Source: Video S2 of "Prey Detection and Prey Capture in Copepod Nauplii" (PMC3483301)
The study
The authors use high-speed video to study feeding in the nauplii (larvae) of three copepod species, two classed as ambush feeders and one that produces a feeding current. They track the body, the appendages (antennules, antennae, mandibles) and the prey frame by frame.

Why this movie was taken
It is the example for Oithona davisae, an ambush feeder, from laboratory cultures. Its caption lists two recorded events, attack 3 and attack 7, presumably shown one after the other. The prey offered is the motile dinoflagellate Oxyrrhis marina (about 17 µm); nauplii measured in the study are about 0.11 to 0.13 mm long. Animals swim freely in filtered seawater at 22°C, back-lit by a halogen bulb, without stain or fluorescent marker. The pink bands in the frames are not explained in the paper. Recorded at 2000 frames per second (0.5 ms apart), shown slowed 80 times; no clock or scale bar is visible in the two frames seen.

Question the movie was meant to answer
How do the nauplius, its appendages and the prey move relative to each other before, during and after an attack?

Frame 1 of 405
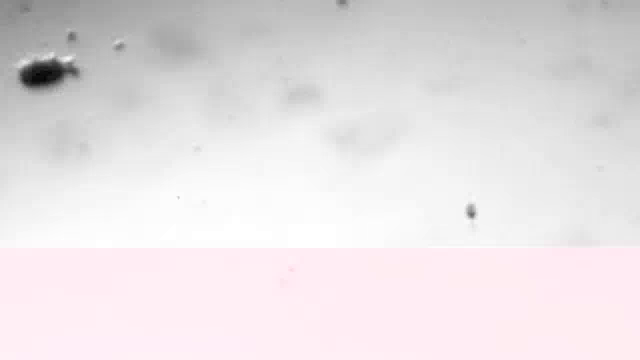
The system is a predator and its prey: an *Oithona davisae* nauplius, a crustacean larva about a tenth of a millimetre long, among motile dinoflagellates. Its three pairs of limbs, the antennules, antennae and mandibles, serve for both swimming and feeding. An ambush feeder makes no continuous feeding current. It typically waits quietly for swimming prey to come close, senses them, probably through the water disturbance their flagella create, and then strikes with rapid limb strokes. At this size, viscosity dominates: water clings to the moving body, so a lunge straight at a cell would tend to push it away. The 0.5 ms sampling should show how limbs, body and prey move to overcome this.

For now, the nauplius is most likely waiting, though a single frame cannot exclude slow drifting or swimming. Its compact body is a dense silhouette because it blocks the backlight, and a short projection at one end is probably a limb or limb pair; individual appendages and setae are not resolved. Two small bodies lie within about a body length of it and are plausible *Oxyrrhis*, and thus candidate targets. A sharper cell far away, perhaps trailing a flagellum, looks out of reach. Neither contact nor capture is evident.

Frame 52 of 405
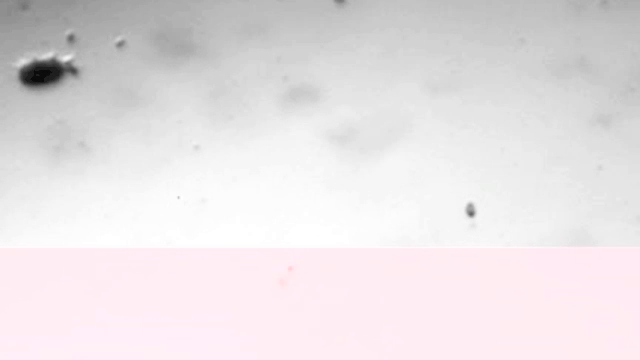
The nauplius stays motionless, which supports the earlier reading that it is waiting. Its body holds position and orientation, and the projecting limb or limb pair keeps the same pose throughout. If each movie frame is one recorded frame, this covers about 25 ms, long enough for a fast limb stroke to show as a change in the silhouette, and none appears.

Such stillness probably serves detection: a predator that is not stirring the water makes little hydrodynamic noise of its own, so setae on its antennules could pick up the faint flow from a swimming flagellate. The two nearby bodies each move steadily by about a quarter to a third of their own width, in opposite directions: the nearer one edges toward the nauplius at roughly 0.2 mm/s, and the other moves the opposite way. A feeding current would be expected to draw both in, so this is better read as each cell swimming on its own, with the nearer one bringing itself closer. Neither touches the nauplius. Whether it has already sensed one cannot be told from its posture.

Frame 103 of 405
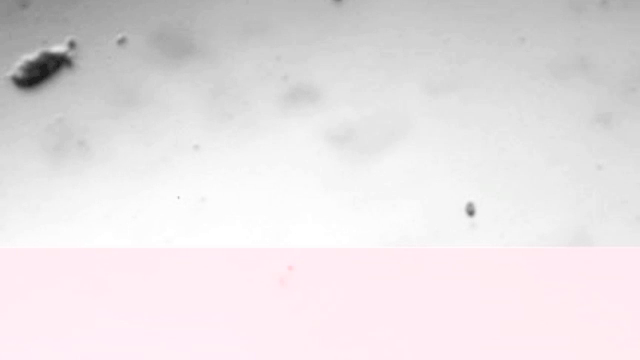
The nauplius breaks its ambush and begins a fast manoeuvre, probably the opening of an attack. It holds its pose through frame 95, but by frame 103, 4 ms later if movie and recorded frames match one to one, its body has swung about a quarter of a right angle with little net travel. Its outline is longer and more uneven, as expected if it also rolls and its limbs beat, although individual appendages stay unresolved.

The nearer cell, the probable prey, edges slowly toward the waiting nauplius until frame 99, then shifts by more than half its own width toward it by frame 103, roughly thirty times faster than before. Water set moving by the limbs or turning body most likely carried the prey, since a flagellate could hardly swim that fast. The second cell keeps its slow, steady course. The prey was not visibly touched beforehand, which favours remote detection, though fine setae could be unseen. Prey and nauplius now nearly meet, but capture is not shown. Which end bears the mouth is unclear, so the projection may not be limbs.

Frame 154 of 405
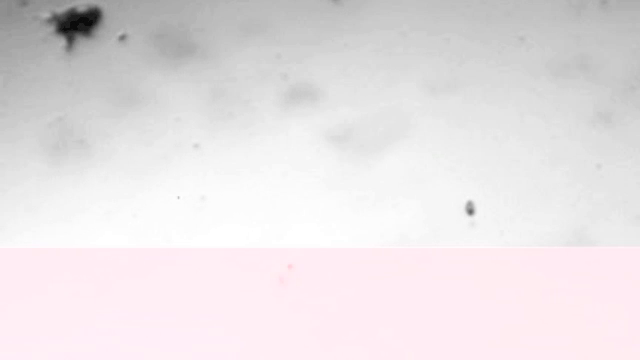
The nauplius carries its attack through as a burst of separate limb strokes along a curving path. Its body surges, slips back, then surges again, one cycle about every 4.5–5 ms if distinct frames are 0.5 ms apart, so it beats its limbs roughly 200 times a second. It slips back at 110–113, 119–122 and 128–133. Each surge outweighs the slip, and the body nets slightly more than a body length in about 12 ms, between frames 103 and 128. Inertia cannot sustain a glide at this size, so each surge stops with its stroke. The nauplius then advances little while turning the same way, nearly half a turn in all. By frame 154 projections stand out from the body, probably spread limbs, though which pair is unclear; some limbs leave the field for part of the turn.

The prey cell merges with the nauplius's outline at frame 107 and is not left behind as the body moves beyond that spot. The likeliest reading is that it is held or swept along, but it could be hidden behind the body, so capture and ingestion remain unproven. The authors report that ambush nauplii jump past prey and draw it in from behind; the onward, turning path fits this. The second cell continues at nearly its previous speed, so it receives no strong flow, unless it lies at another depth.

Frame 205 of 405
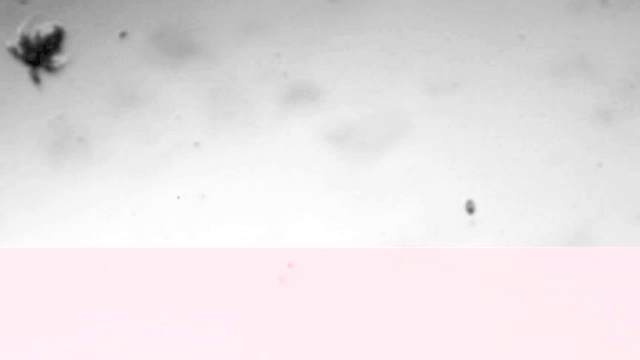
The nauplius turns its lunge into a bout of limb-driven swimming or prey handling, with a slower beat. Its appendages separate into a splayed fan of at least four projections, and they can now be followed through whole cycles: they sweep rearward as the body advances (about 166–172, 181–190 and 196–205) and swing forward, bunching ahead of the head, as it slips back (172–179 and 190–195). One cycle takes about 7 ms if distinct frames are 0.5 ms apart, roughly 140 beats a second. The limbs cluster at the leading end and the smooth end trails, so the animal is moving head first.

It advances a bit less than a body length in about 25 ms. Each return stroke gives back about a seventh of a body length, and the net gain is about a fifth of a body length per beat. Such reversals are expected at this scale, where limbs returning forward push the body back almost at once.

No prey cell reappears in the wake, which fits prey held among the limb bases near the mouth, but neither holding nor ingestion is visible. The second cell is left almost in place, suggesting that the nauplius is not pursuing it and that its limb-driven flow is short-ranged.

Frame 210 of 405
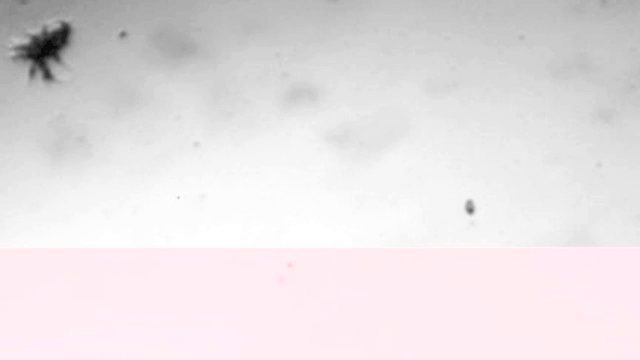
The nauplius is in what looks like the return half of a limb beat, and the cost of that return is a backward slip. Limbs on both sides swing from a sideways or rear-pointing pose toward the head end, and a previously overlapping limb separates by frame 209. Meanwhile the rounded rear end moves steadily backward by roughly a tenth of a body length. This takes about 2.5 ms if movie and recorded frames match, and it supports the earlier explanation of the reversals: limbs pushed forward drive the body back at once, with almost no coasting.

The pale, curved fringes at the limb tips are probably setae. They trail behind the moving limbs, which could reduce drag on the return, although a change of viewing angle could also alter their outline. Net progress therefore needs a more effective backward stroke, not seen in this interval.

No separate prey cell emerges among the opening limbs, so its fate remains uncertain. The distant cells stay put, again consistent with short-ranged flow.

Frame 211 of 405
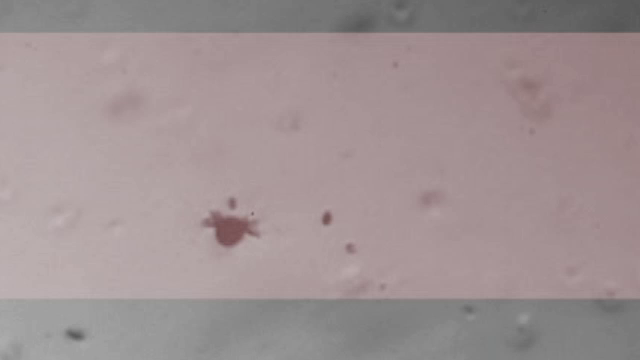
A second encounter begins here, very probably attack 7. The nauplius, its pose and all the cells around it change at once, so this is a cut between recordings and not a movement. The first recording therefore ends without showing whether its prey was eaten.

This nauplius lies in a view that separates its parts better: the rounded rear is smooth, while limbs spread to both sides from the broader, presumably head, end. A compact cell, probably *Oxyrrhis*, sits just beyond that end, separated from the body by less than its own length. Setae too fine to resolve could already bridge this gap. Two other cells lie farther off, to one side.

Spread limbs would suit an ambusher, holding sensory setae, particularly on the antennules, out into undisturbed water. A single moment cannot separate waiting from an attack already under way, and focal depth could make the prey look closer than it is.

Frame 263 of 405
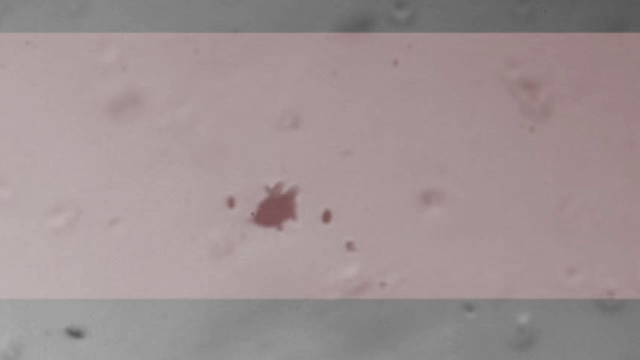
The waiting nauplius breaks its ambush and jumps past the cell closest to it. It holds its spread-limb pose through about frame 226, starts to swing at 227–228, and within about 3 ms has turned its head strongly toward the side where the two farther cells lie. Its limbs then drive it about a body length between frames 237 and 254, about 8 ms if movie and recorded frames match, in two surges separated by a backward slip. It slips again to 258 and then starts another stroke while turning back toward the side of the passed cell, so the small net travel at the end is a beat in progress and not a stop. Each slip shows how quickly viscosity ends a stroke's gain.

The near cell overlaps a limb at 231 and again at about 236–240, then reappears separate, carried about half its width away from the departing nauplius. It then rocks back and forth by up to about a quarter of its width as the limbs beat, although the nauplius is moving away: the beat's flow reaches it, but no capture is visible. It may be prey jumped past and not yet drawn in. The next cell, less than a body length ahead, is an alternative target, but it shows no matching rocking, so it may lie outside the flow or at another depth.

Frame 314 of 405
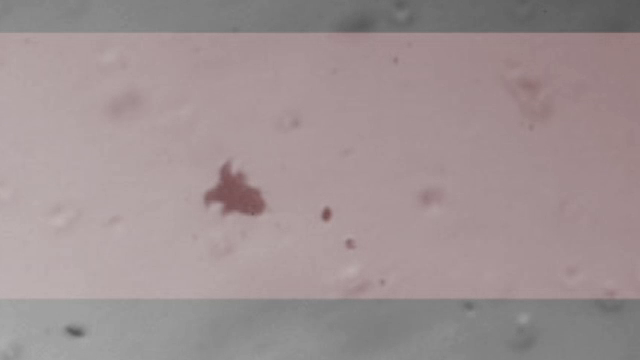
The nauplius turns back on the cell it had passed, and that cell, not the one ahead, now looks like the target: the nauplius jumped past its prey before drawing it in. Between frames 263 and 289 (about 13 ms if movie and recorded frames match), its limb-bearing head end swings round to face this cell. The cell is drawn toward the limbs by about half its own width before visible contact, not smoothly but in steps, rocking back a little with each beat, while the cell on the other side does not rock at all. This is what an intermittent feeding current, made by the beating limbs, should do to prey, and it avoids the push of a direct lunge.

By 296 the cell touches the limb fan. A cell-sized lump at the limb tips then rides forward with the advancing body and back as it slips (299–303), which fits held prey, though it could be a limb tip. With its limbs pointing forward until 305, the nauplius next advances to 312 on a rearward stroke and is slipping again by 314. One such beat takes about 5.5–6 ms. The prey does not reappear, which suggests capture, but the body still covers its last position, so holding and ingestion remain unproven.

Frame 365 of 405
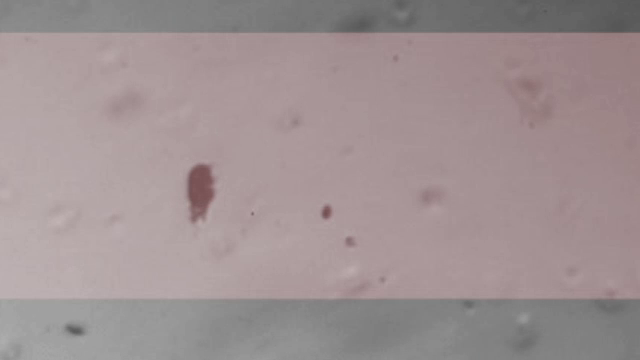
The nauplius probably carries its prey off and shifts from swimming to handling it. It moves on about three-quarters of a body length, uncovering the area where the prey merged with it, and no cell is left there. This strengthens the capture reading, although ingestion is still not visible.

Meanwhile its head end swings through roughly a right angle, and the limb fan opens and folds forward with each beat: spread at 322 and 333, folded ahead of the head at 326 and 339. The body slips back at each folding. From about 349 the body is narrow, with short projections along one flank and others at the head end, so it has probably also rolled into side view, and some of the apparent change in limb spread comes from that roll.

Net travel nearly stops after 348, but the limbs keep beating and the body still rocks forward and back, as expected if the limbs now work food toward the mouth more than they swim. The pale stub that swings out at the head end by 357 is more probably a limb than held prey, being longer and fainter than a prey cell. Neighbouring cells stay put, so the nauplius makes no far-reaching current.

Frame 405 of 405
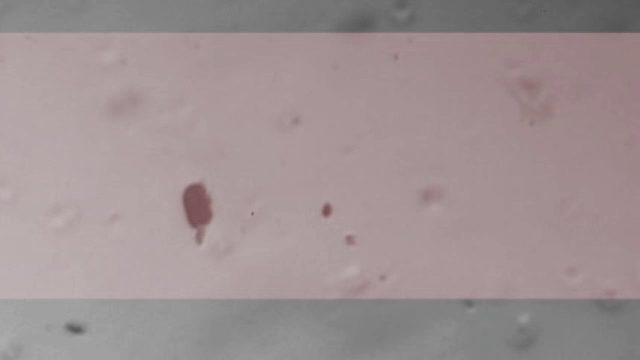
The nauplius keeps beating its limbs and creeps forward in small steps, probably handling food or swimming gently; it has not resumed its motionless ambush. Its body advances to about 376, slips back until 384, advances to 396, slips until 399 and advances again, so one beat takes about 8 ms if distinct frames are 0.5 ms apart, roughly 125 a second. Each beat nets only about an eighth of a body length. The nauplius gains roughly two-fifths of a body length in about 20 ms, from a slipped-back position to an advancing one, several times slower than the lunge.

The stub at the leading end changes angle and length with each beat, folding against the head around 369 and extending again by 373, so it is more likely overlapping antennules seen from the side than held prey. The shifting projections along one flank would then be antennae and mandibles near the ventral mouth, where food would be worked inward.

No prey cell is released and neighbouring cells hardly move. Capture remains probable, but the recording ends without visible ingestion.

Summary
An *Oithona* nauplius hunts by waiting still, probably sensing the flow made by swimming prey, then striking with limb strokes in water too viscous for coasting. Times count each distinct frame as 0.5 ms; about every 25th movie frame repeats the one before.

In the first recording, the nauplius waits about 45 ms while a nearby cell, probably *Oxyrrhis*, edges toward it. It pivots from frame 96 as the cell is pulled in, and the cell merges with its outline at 107 (about 51 ms). The nauplius lunges more than a body length by 128 in strokes about 4.5–5 ms apart, makes nearly half a turn, then swims unevenly with a slower beat of about 7 ms, slipping backward at each return stroke, until about 100 ms.

After the cut at frame 211, the nauplius breaks its wait at about 8 ms. It lunges past the cell near its head by 254 (about 21 ms) and turns back by 289. The cell is drawn in stepwise and meets the limbs at 296 (about 40 ms). The nauplius moves away, nearly stops after 348, and creeps with limbs beating about every 8 ms to the end, about 93 ms into this recording. No prey is released; capture is probable, ingestion unseen.

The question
The movie answers this partly. Before attack, body and limbs are still, and the prey at most swims slowly (frames 1–95 and 211–226). During attack, the nauplius moves far more than its prey: it pivots and lunges (96–128), or passes the prey and turns back (227–289). In the first attack the prey is pulled more than half a cell width in about 2 ms. In the second it is first carried about half a width away, then drawn back toward the limbs while rocking with each beat, as an intermittent limb-driven current would do. Limbs swing forward as the body slips back and rearward as it advances, and no prey reappears (154–210, 296–405). The passing jump is clear only in the second attack. The beat is resolved, but individual limb pairs, setal contact and ingestion are not, and depth is unknown.

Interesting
1. The prey makes no visible escape before contact. Its fast movements follow the nauplius's beat, toward or away from it, and look passive. It may fail to sense the strike or react too slowly. I am moderately sure of the absence, not of the cause. Exposing *Oxyrrhis* to calibrated flow pulses would give its response threshold and delay.

2. In the second attack the target rocks with the beat from most of a body length away, while the non-target cell ahead, at a similar distance, does not rock measurably. Strike flow may be directed or confined, which would leave other prey undisturbed and limit signals to the nauplius's own predators. I am sure of the difference, less of the confinement, because cells may lie at other depths. Three-dimensional particle tracking could map the flow.

3. The nauplius does not resume stillness in the roughly 50 ms after either apparent capture, and its beat slows in both: from about 4.5–5 to 7 ms, and from about 6 to 8 ms, roughly 20–25 ms after the prey reaches the limbs. The slowing may mark a switch from drawing prey in to handling it, and handling may mask hydrodynamic sensing. The slowing is clear in these two cases; its meaning is a guess. Longer recordings of hits and misses would show whether it follows only captures.

